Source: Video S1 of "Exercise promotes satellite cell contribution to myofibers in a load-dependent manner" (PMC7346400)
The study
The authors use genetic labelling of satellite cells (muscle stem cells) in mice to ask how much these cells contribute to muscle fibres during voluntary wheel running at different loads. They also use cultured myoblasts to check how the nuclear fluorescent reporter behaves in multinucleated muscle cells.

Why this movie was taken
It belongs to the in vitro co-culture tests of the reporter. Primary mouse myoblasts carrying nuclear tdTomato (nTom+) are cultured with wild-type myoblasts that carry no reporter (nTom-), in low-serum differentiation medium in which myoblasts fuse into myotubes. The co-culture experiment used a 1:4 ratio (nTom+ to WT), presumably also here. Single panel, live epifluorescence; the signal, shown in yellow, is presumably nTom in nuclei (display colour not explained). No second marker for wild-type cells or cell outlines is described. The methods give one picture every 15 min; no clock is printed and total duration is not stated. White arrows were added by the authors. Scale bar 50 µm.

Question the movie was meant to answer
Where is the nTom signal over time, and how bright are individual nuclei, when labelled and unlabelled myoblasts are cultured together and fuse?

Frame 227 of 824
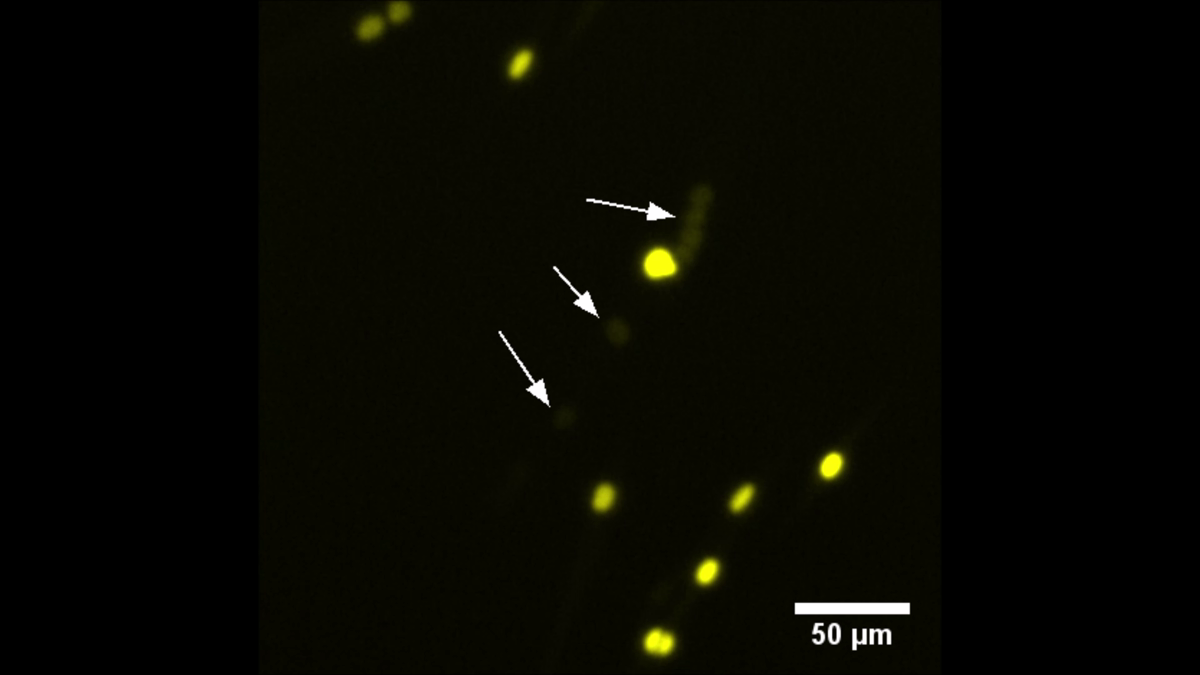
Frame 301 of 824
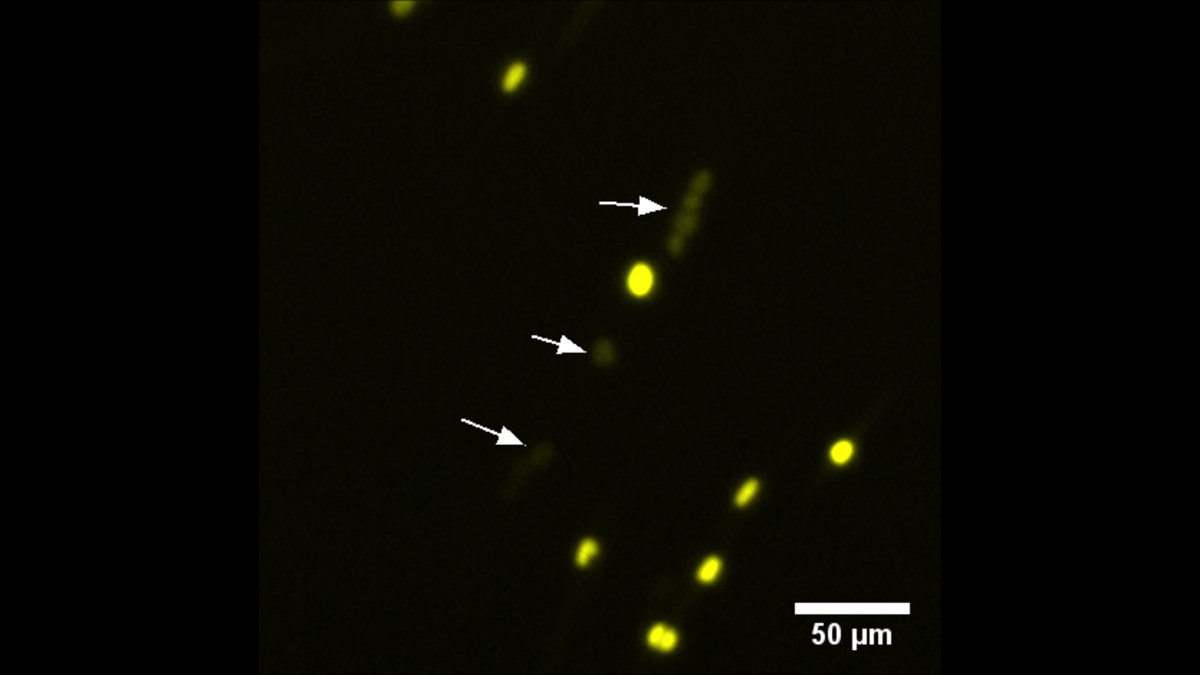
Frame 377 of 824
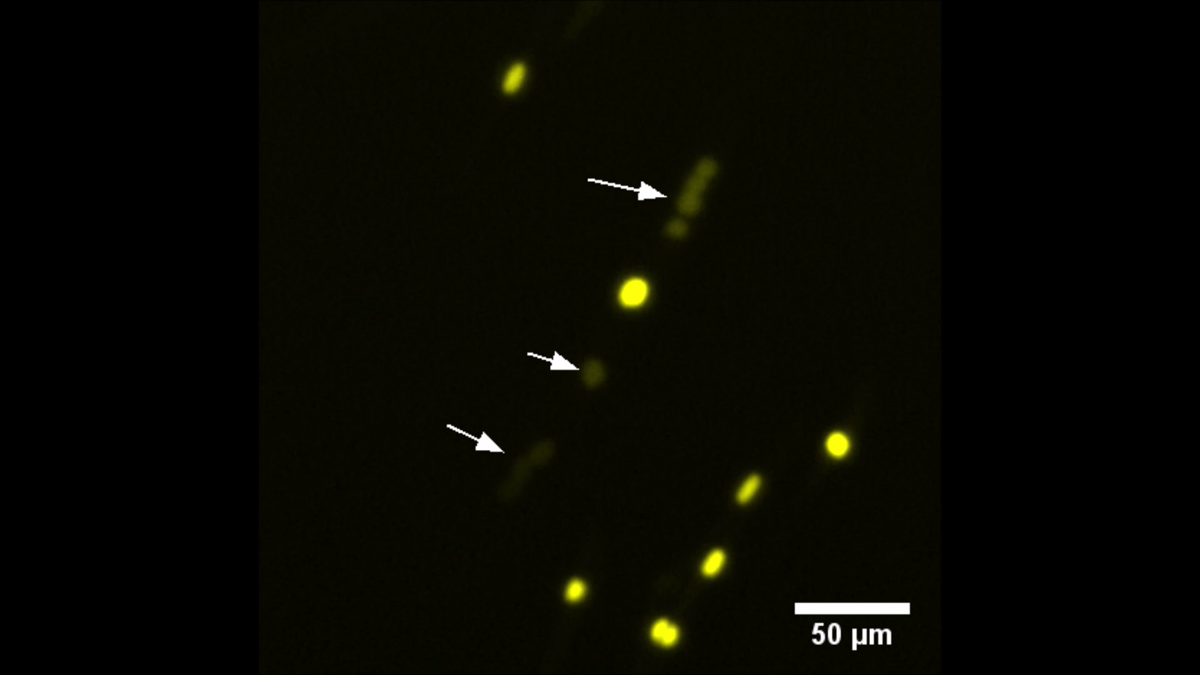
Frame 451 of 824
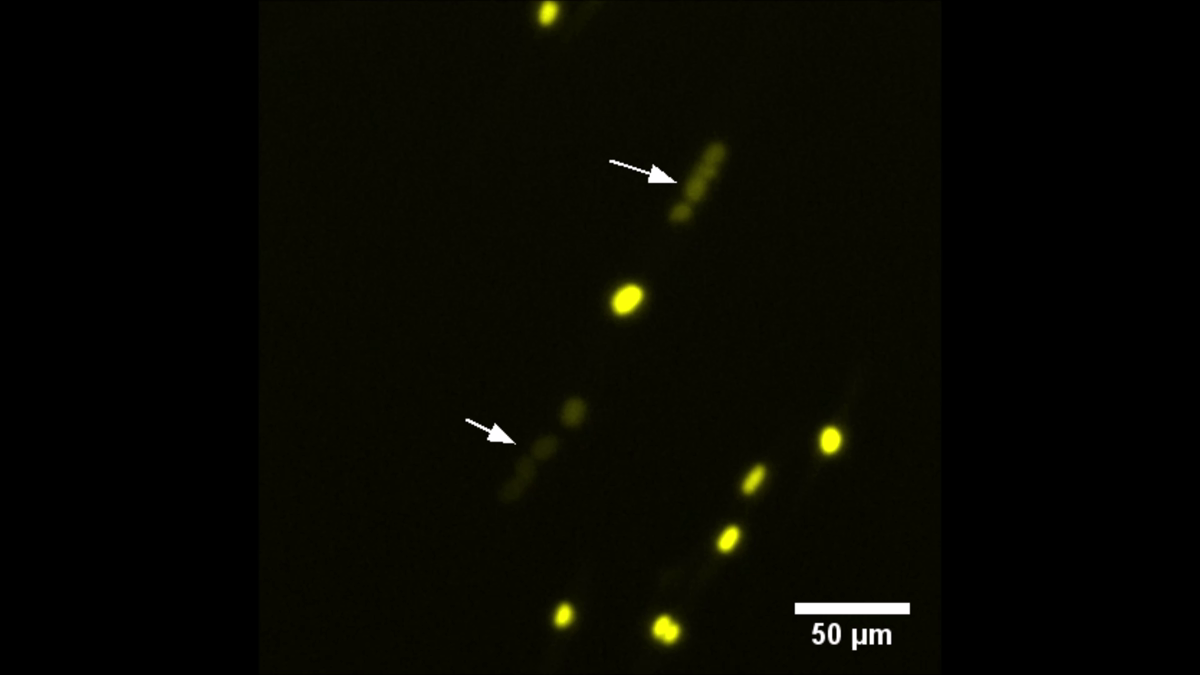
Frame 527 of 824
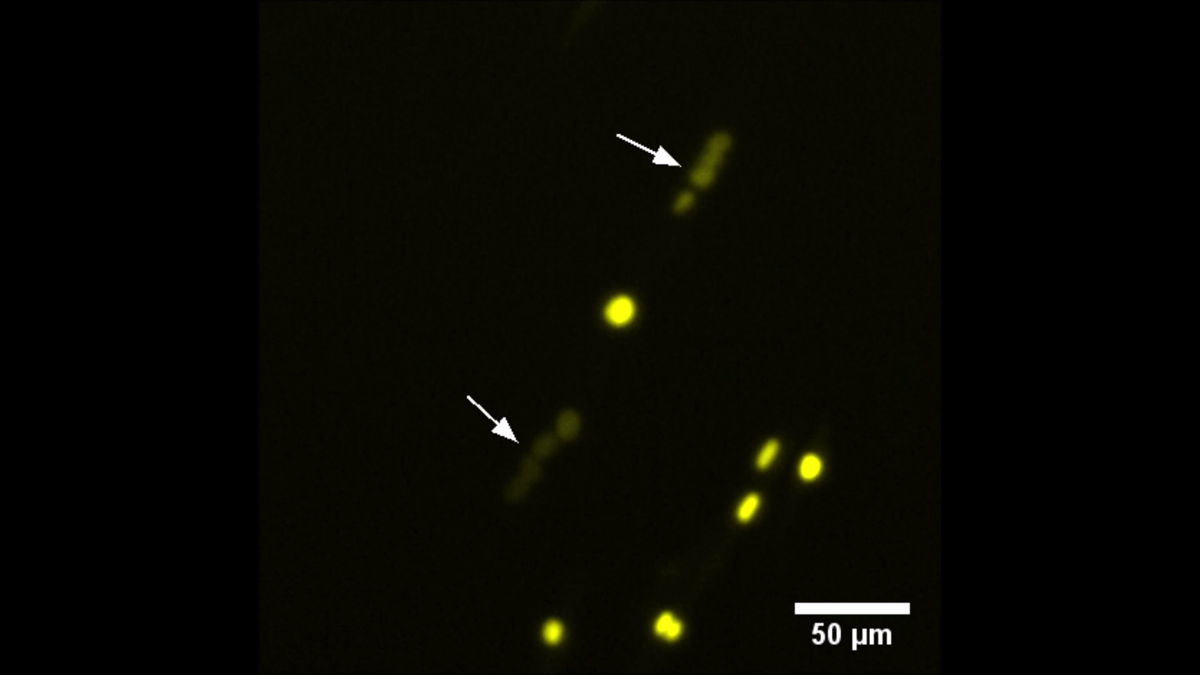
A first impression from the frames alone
Donor nucleus moves from one side of the row to its midpoint and stays near it. Seen: at frame 227 the donor lies beside the chain, roughly 40 µm off the midpoint between the outermost row nuclei. By my rough readings from the contact sheets, this offset falls to about 24, 20, 12 and 3 µm at frames 301, 377, 451 and 527. It then stays within about 10 µm while the row lengthens and its neighbours cluster on both sides. Known: nuclei added to cultured myotubes by fusion can move toward the cell centre by microtubule and dynein transport. Inference: the donor may be the newest nucleus and be centring, with the reporter gradient recording its changing position. The notes describe sorting into two groups, but not this convergence.

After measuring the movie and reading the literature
Newly fused muscle nucleus drifts past row's middle
In the one fusion filmed, the labelled nucleus drifts from one side of the visible row of nuclei to about its middle while the other nuclei separate into two groups, but whether it stops at the middle depends on how the middle is defined.

The film shows one fusion, so nothing here can be generalised, and the decisive tests (cell outlines, more fusions, motor inhibition) cannot be run. There is no second movie.

Within that limit the displacement is real. The file holds 11 pictures. From frame 227 to 527 the donor's distance from the midpoint of the outermost visible nuclei falls from 39 to 29, 20, 12 and 3 µm, near the first reader's estimates and well beyond a 2.4 µm error. The donor itself travels 43 µm, opposite to its direction before its neighbours lit up. Two bystanders do not share this motion; a third, apparently unfused, moves the same way with slowing steps, so travel in this direction is not special to a fused nucleus.

Arrival and staying are weaker. For the reader's landmark the donor does remain within about 10 µm. But I tried six definitions of the middle: it crosses all six and ends within 10 µm of only one, finishing 11-24 µm beyond the others. Its gap from the nearest upper nucleus widens from 11 to 85 µm without a pause as it passes the middle. A faint disc entering the field would, if part of this cell, put it 38, 23 and 13 µm off in the last three pictures. Haze beyond the upper nuclei suggests that the cell is longer than the row.

The whole row explains more. All four upper nuclei move up by 30-34 µm; the donor and all three tracked lower nuclei move down by 31-61 µm. The row is splitting in two, and the donor, fifth of about nine, travels down with the lower side. Against this as a full account, seven of seven tracked residents recede from the midpoint and only the donor approaches it, and one resident began at the middle and left. Active centring therefore stays possible, at about 15%. Its cause is untested.

Brightness does not simply follow present distance: an upper nucleus 85 µm away is brighter than a lower one 54 µm away.

In the passages read, the source paper uses the film only for reporter transfer within 15 min. Fig. 4 has no tracks; Figs 3, S3 and S5 concern muscle in vivo. Movement of new nuclei toward the myotube centre is established (PMC3859928), and splitting into two groups is known in fly muscle (PMC6013246). What is left as new is one joint track of a marked newcomer and its residents: a modest case of known behaviour.

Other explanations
1. Active centring of the newest nucleus, as the first reader proposed: about 15%. For: reversal near fusion; approach from 39 to 3 µm; 1 of 8 tracked nuclei, the donor, approaches while 7 of 7 residents recede. Against: no pause at the middle, overshoot under all six definitions, final offset above 10 µm in 5 of 6, and motion away from the nearest group. The required test (cell ends, several fusions, inhibitors) cannot be run.
2. Centring is only a product of the landmark (dim lower nuclei, field edge, entering disc): about 15%. For: the result changes with the definition, and haze extends 45-75 µm past the upper nucleus at frame 301 (0.5-0.7 grey levels; right-angle controls up to 0.35), so the row is probably shorter than the cell. Against: the donor's own 43-µm displacement is real.
3. Donor bridging two separate myotubes: about 5%. For: two groups. Against: one straight axis and haze to both sides; no outline to decide.
Stage drift: rejected by bystanders B and C. Bleaching, saturation and display scale do not move centroids; donor brightness itself is clipped.

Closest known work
PMC3859928 (opened, passages), nearest: review stating that each newly fused nucleus is actively moved to the centre of the immature myotube (citing Kelly and Zacks 1969; Cadot 2012), with Dynein pulling from the central cluster, and Cdc42, Par6 and Par3. Same: a new nucleus leaves its entry side after fusion. Different: here it moves away from the nearest group and crosses the middle without pausing.
PMC6013246 (opened, passages): fly embryonic myonuclei cluster, split into two groups going to opposite poles, then spread. Same: two groups separating. Different: species; no marked newest nucleus.
PMC13518885 (opened, passages): median myonuclear speeds 0.21-0.43 µm/min; donor here 0.24-0.73 µm/min if steps are 15 min. 
Primary papers not available: PMC3410389 (Cadot 2012), PMC4915500, PMC5385935, PMC3482321.
Left as new: only the joint track of one marked new nucleus and its residents.

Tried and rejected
Field drift: not shared by bystanders B and C, though A moves similarly. Repeated frames: pictures are merely held. Measurement error: SD 2.4 µm, too small to make the approach. Alternative midpoints: approach survives in all six at first, but arrival-and-stay fails in five. Cell ends from haze: excess above the upper end, nothing usable below, so unresolved. Rows before frame 227: lower nuclei too dim for a midpoint. L3 was not tracked because it was not resolved early. Reporter gradient as a read-out of present distance: not supported; at frame 751 U4 is farther from the donor than L1 (85 v 54 µm) yet brighter (about 79 v 48-53). Later gain is on the lower side (lowest nucleus about 18 to 27-29, top nucleus 57 to 56, frames 527 to 751), compatible with history plus the move but not proof.

